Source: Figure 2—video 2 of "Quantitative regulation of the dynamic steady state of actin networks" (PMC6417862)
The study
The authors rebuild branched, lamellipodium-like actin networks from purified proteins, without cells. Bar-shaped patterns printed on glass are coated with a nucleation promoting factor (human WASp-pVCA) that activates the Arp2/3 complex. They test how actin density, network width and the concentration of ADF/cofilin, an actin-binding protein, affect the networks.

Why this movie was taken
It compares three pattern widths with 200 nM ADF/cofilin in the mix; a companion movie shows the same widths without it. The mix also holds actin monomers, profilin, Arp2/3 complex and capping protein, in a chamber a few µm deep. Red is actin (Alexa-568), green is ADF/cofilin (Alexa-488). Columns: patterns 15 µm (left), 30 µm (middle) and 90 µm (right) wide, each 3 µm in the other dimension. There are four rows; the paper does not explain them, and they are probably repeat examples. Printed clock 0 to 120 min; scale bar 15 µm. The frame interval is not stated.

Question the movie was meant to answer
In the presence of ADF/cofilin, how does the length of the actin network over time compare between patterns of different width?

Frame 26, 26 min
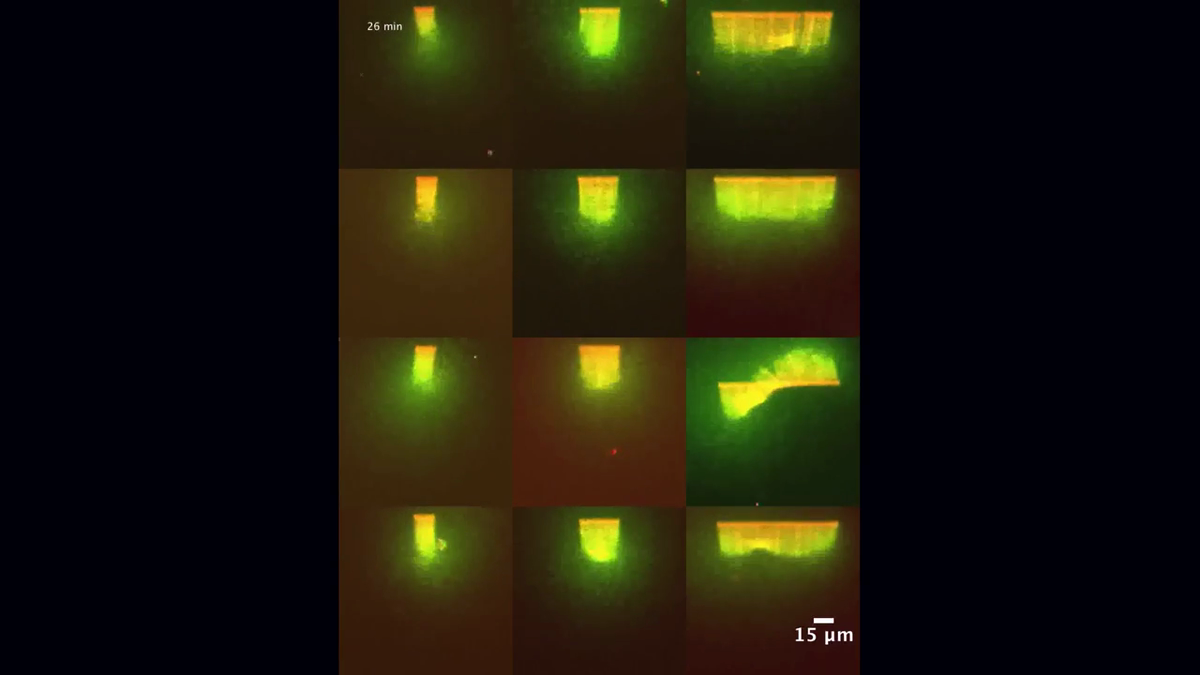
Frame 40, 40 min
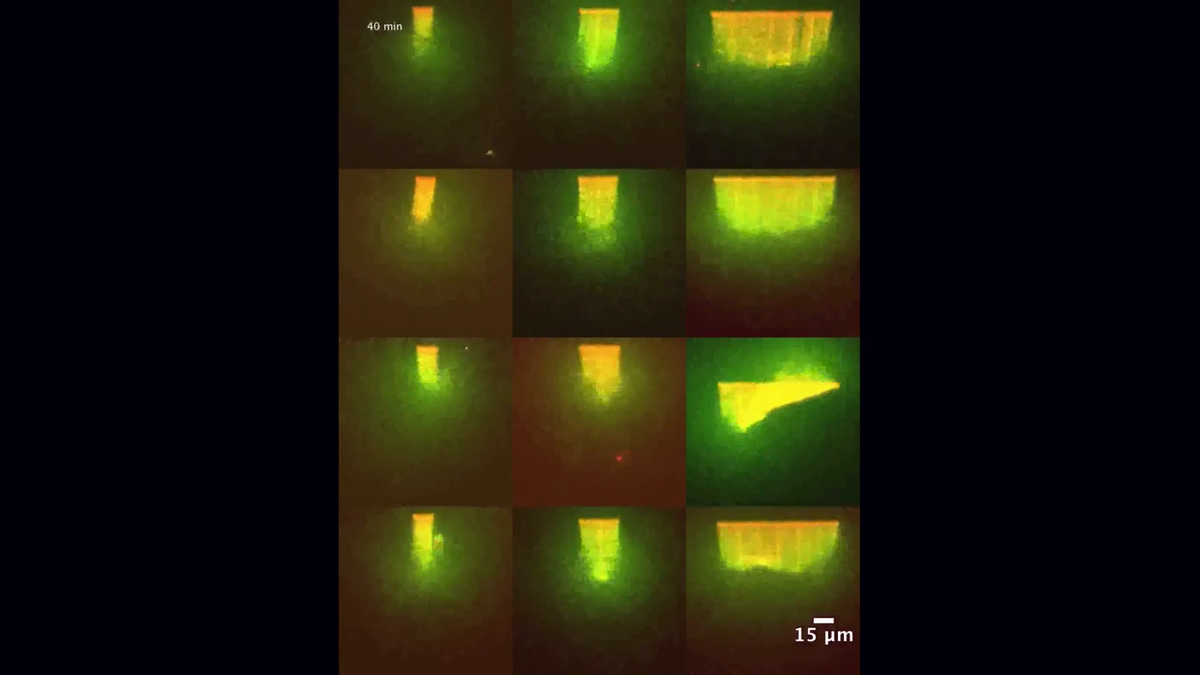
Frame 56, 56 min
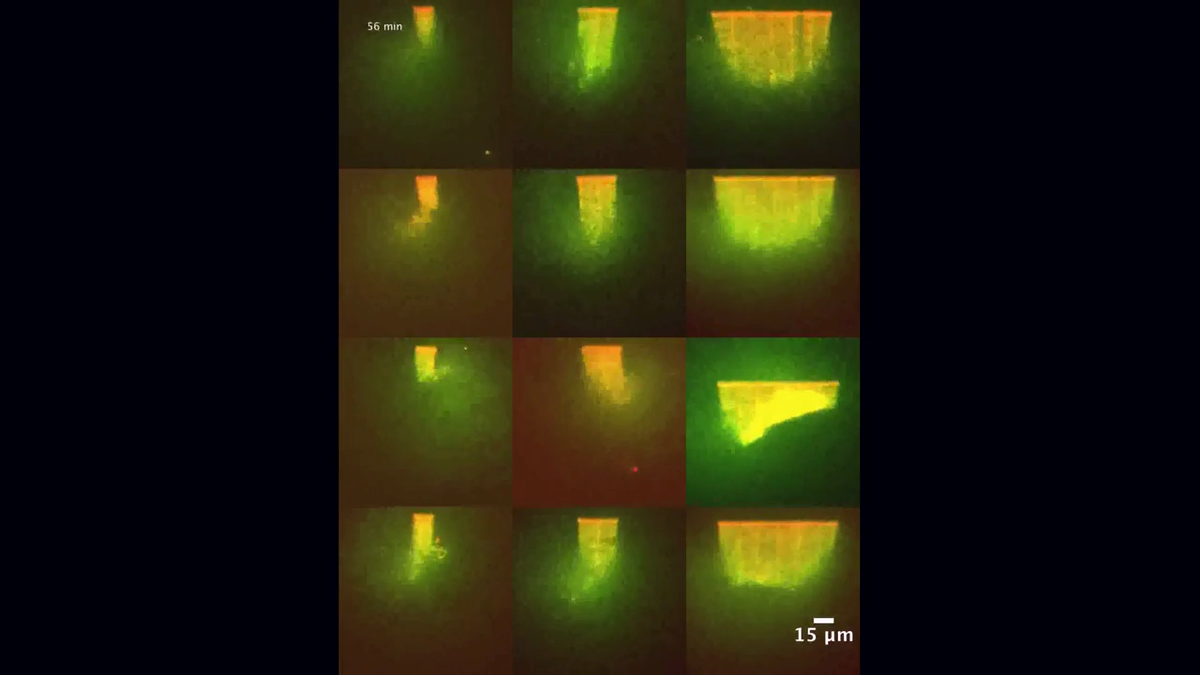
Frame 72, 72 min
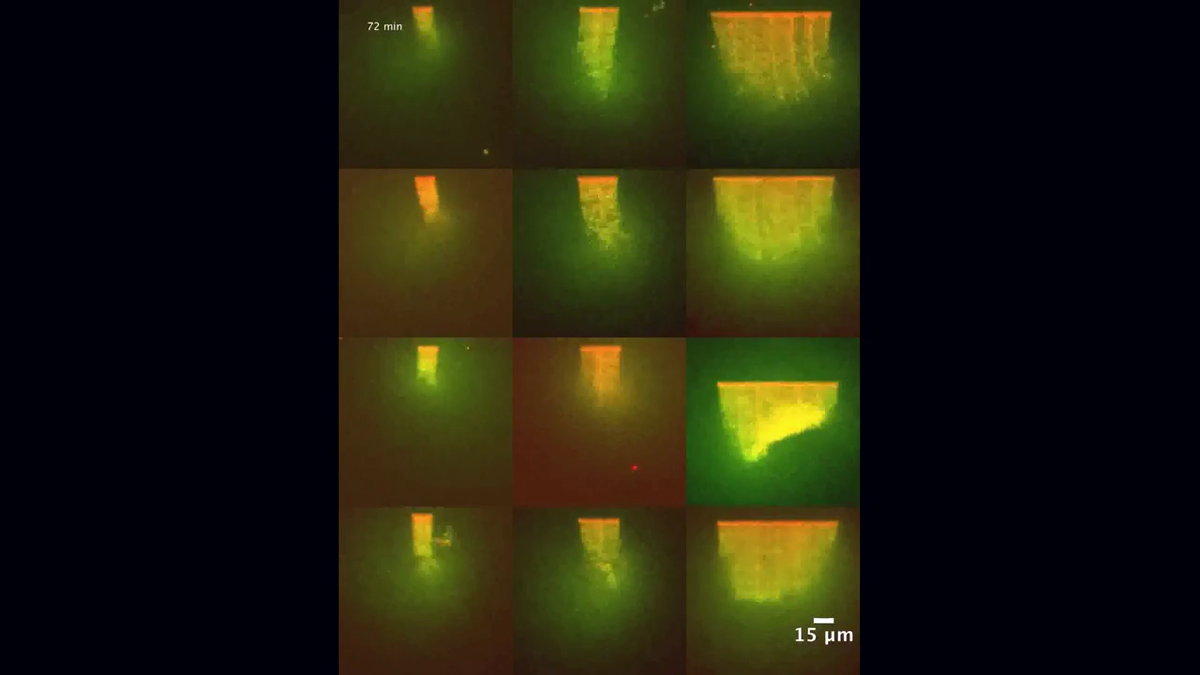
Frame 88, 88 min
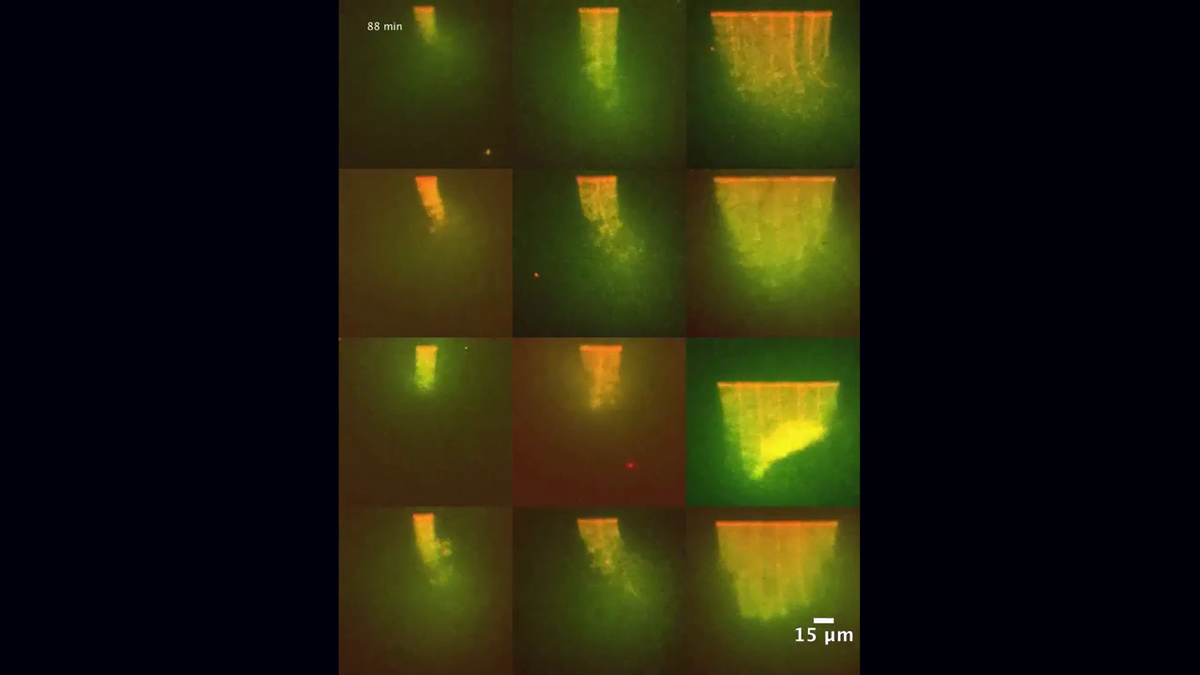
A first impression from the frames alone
Flank taper could set a width-proportional length limit without ADF/cofilin depletion. Seen: networks leave the bar at full width and later become trapezoids. The flanks of the formerly split wide network run inward as fairly straight lines, and the third-row medium network narrows almost to a point by frames 32–45. By eye the inward slope looks similar in the two (about 0.3–0.4 µm per flank per µm of length; rough, and the wide network's two flanks differ). Inference: since distance from the bar records age, a straight flank means sideways loss at a roughly constant speed. Two such flanks would meet at a length proportional to bar width, so narrow networks end first and wide ones had not yet reached their limit. This geometric account competes with local ADF/cofilin depletion, and the notes mention tapering without drawing this consequence. Caveats: some narrow networks end as blunt strips, and pieces also break off.

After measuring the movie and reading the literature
Wide actin sheets taper, narrow ones barely
With the actin-cutting protein ADF/cofilin present, three wide lab-made actin sheets narrowed away from their base at least twice as steeply as medium or narrow ones, so the same sideways erosion at every width cannot be what makes narrow sheets end first; why wide sheets taper is not settled.

A branched actin sheet growing from a printed bar carries its age along its length. The first reader saw wide sheets become trapezoids in ADF/cofilin and proposed that both sides are eaten at one constant speed, so that flanks meet at a length proportional to bar width.

What cannot be tested here comes first. No movie varies ADF/cofilin supply at the flanks, only display intensities exist, and the edge ratio was not measured in medium or narrow sheets. The cause of the taper is therefore inferred.

The wide taper is real. In 3 of 3 measured wide sheets it is steeper than in 4 of 4 medium and 4 of 4 narrow sheets, at three thresholds, with means of about 0.3, 0.1 and 0 at half-maximum. It appears in one further wide sheet, and is small in 3 of 4 control wide sheets. A mixed-density ADF/cofilin movie shows no clear wedge.

The shared slope, and with it the proposed length limit, fails. The row-3 medium sheet is a strip with a ragged tongue, not a wedge. Lengths rise only 1 : 1.6 : 2.3 for widths 1 : 2 : 6, although the paper's own averages lie nearer to proportional.

ADF/cofilin depletion acting in two dimensions is my best guess. The ADF/cofilin-to-actin ratio exceeds the centre in 48 of 48 flank readings, from three sheets. But actin is lower in 47 of these, and ADF/cofilin itself is lower in 8. The paper's equations with local breakage produce wide taper and blunt narrow sheets, yet predict too strong an edge excess and too short sheets, and some parameters nearly remove the taper. Contraction stays open: fractional narrowing is similar in wide and medium sheets, and streak convergence accounts for most of the flank slope in 4 of 17 cases. Sparser edges from the start stay open too. Recovery of width with time is modest in two of three rows.

The paper shows tapered sheets but states that constant width was observed, and its simulated network stays rectangular beside a tapering real one. That mismatch is the useful residue. Width-dependent length and depletion are already its conclusions, tapering tails were known, and no other paper was opened, so interest is moderate. Raw profiles across the width, with and without ADF/cofilin and at intermediate widths, would decide.

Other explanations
1. Same constant-speed erosion at every width, giving a length proportional to width (first reader): about 0.04. For: wide taper is real; the paper's mean lengths at 58 min (read off the plot, about 6, 11, 26 µm, 1 : 1.8 : 4) are nearer proportional than the movie's. Against: slope differs with width, the reader's own refuting test. A half-taper of 0.3 leaves a 32 µm sheet at under half width 28 µm from the bar; measured mean width was 0.87-0.97 at 24 µm and 0.80-1.03 at 32 µm after frame 30. At the measured slopes flanks would meet near 145-150 µm for both medium and wide, beyond their actual ends.

2. Contraction or splay: about 0.15. For: similar fractional narrowing in wide and medium; control wide narrows about 5%; best streak convergence is at least three-quarters of the flank slope in 4 of 17 wide row-times (row 1 frames 88, 104; row 4 frames 72, 88). Against: it is about 60% or less in the other 13 of 17. The test is imprecise: control streaks gave 0-0.16 where flanks taper about 0.05.

3. Edges sparser from the start, breaking first even with uniform ADF/cofilin: about 0.2. For: actin lower at 47 of 48 flank readings; the paper's breakage rate rises as actin falls. Not separated from loss under way; control edge density was not measured.

4. Bending, peeling and breakage as the main cause of wide taper: about 0.12. It visibly ends medium and narrow networks.

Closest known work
Only the source, PMC6417862, was opened. Same: data, width-dependent length, ADF/cofilin depletion. Different: it states constant width and uses width-averaged ADF/cofilin. Left as new relative to it: the measured rise of flank taper with bar width in this movie and the mismatch with the constant-width statement.
Seen only as search results, not opened: PMC5608943 (2017), monomer depletion and growth in reconstituted lamellipodia; PMC10152149 (2023), comet tails with limited components; PMC7148320 (2020), growth-depletion feedback in dense networks. Their full texts could contain flank data. Michalski & Carlsson 2011 (constant width predicted) and Carlier 1997 (tails taper as they decay) are known only through the source's Discussion. Six searches were run; absence from print is not established.

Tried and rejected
One slope for all widths: rejected at three thresholds. Length proportional to width: not seen in this movie. Taper as a general growth or imaging effect: small in 3 of 4 control wide networks (row-1 fits there are unreliable, 15 µm bent and 90 µm with debris). Age-only flank: weakly disfavoured; the recovery is small in rows 1 and 2. Contraction: not rejected, matches the flank in 4 of 17 row-times. Depletion model: taper nearly lost with saturating binding and delayed with slow binding. Row-1 narrow contours were corrupted by clock text at some frames.

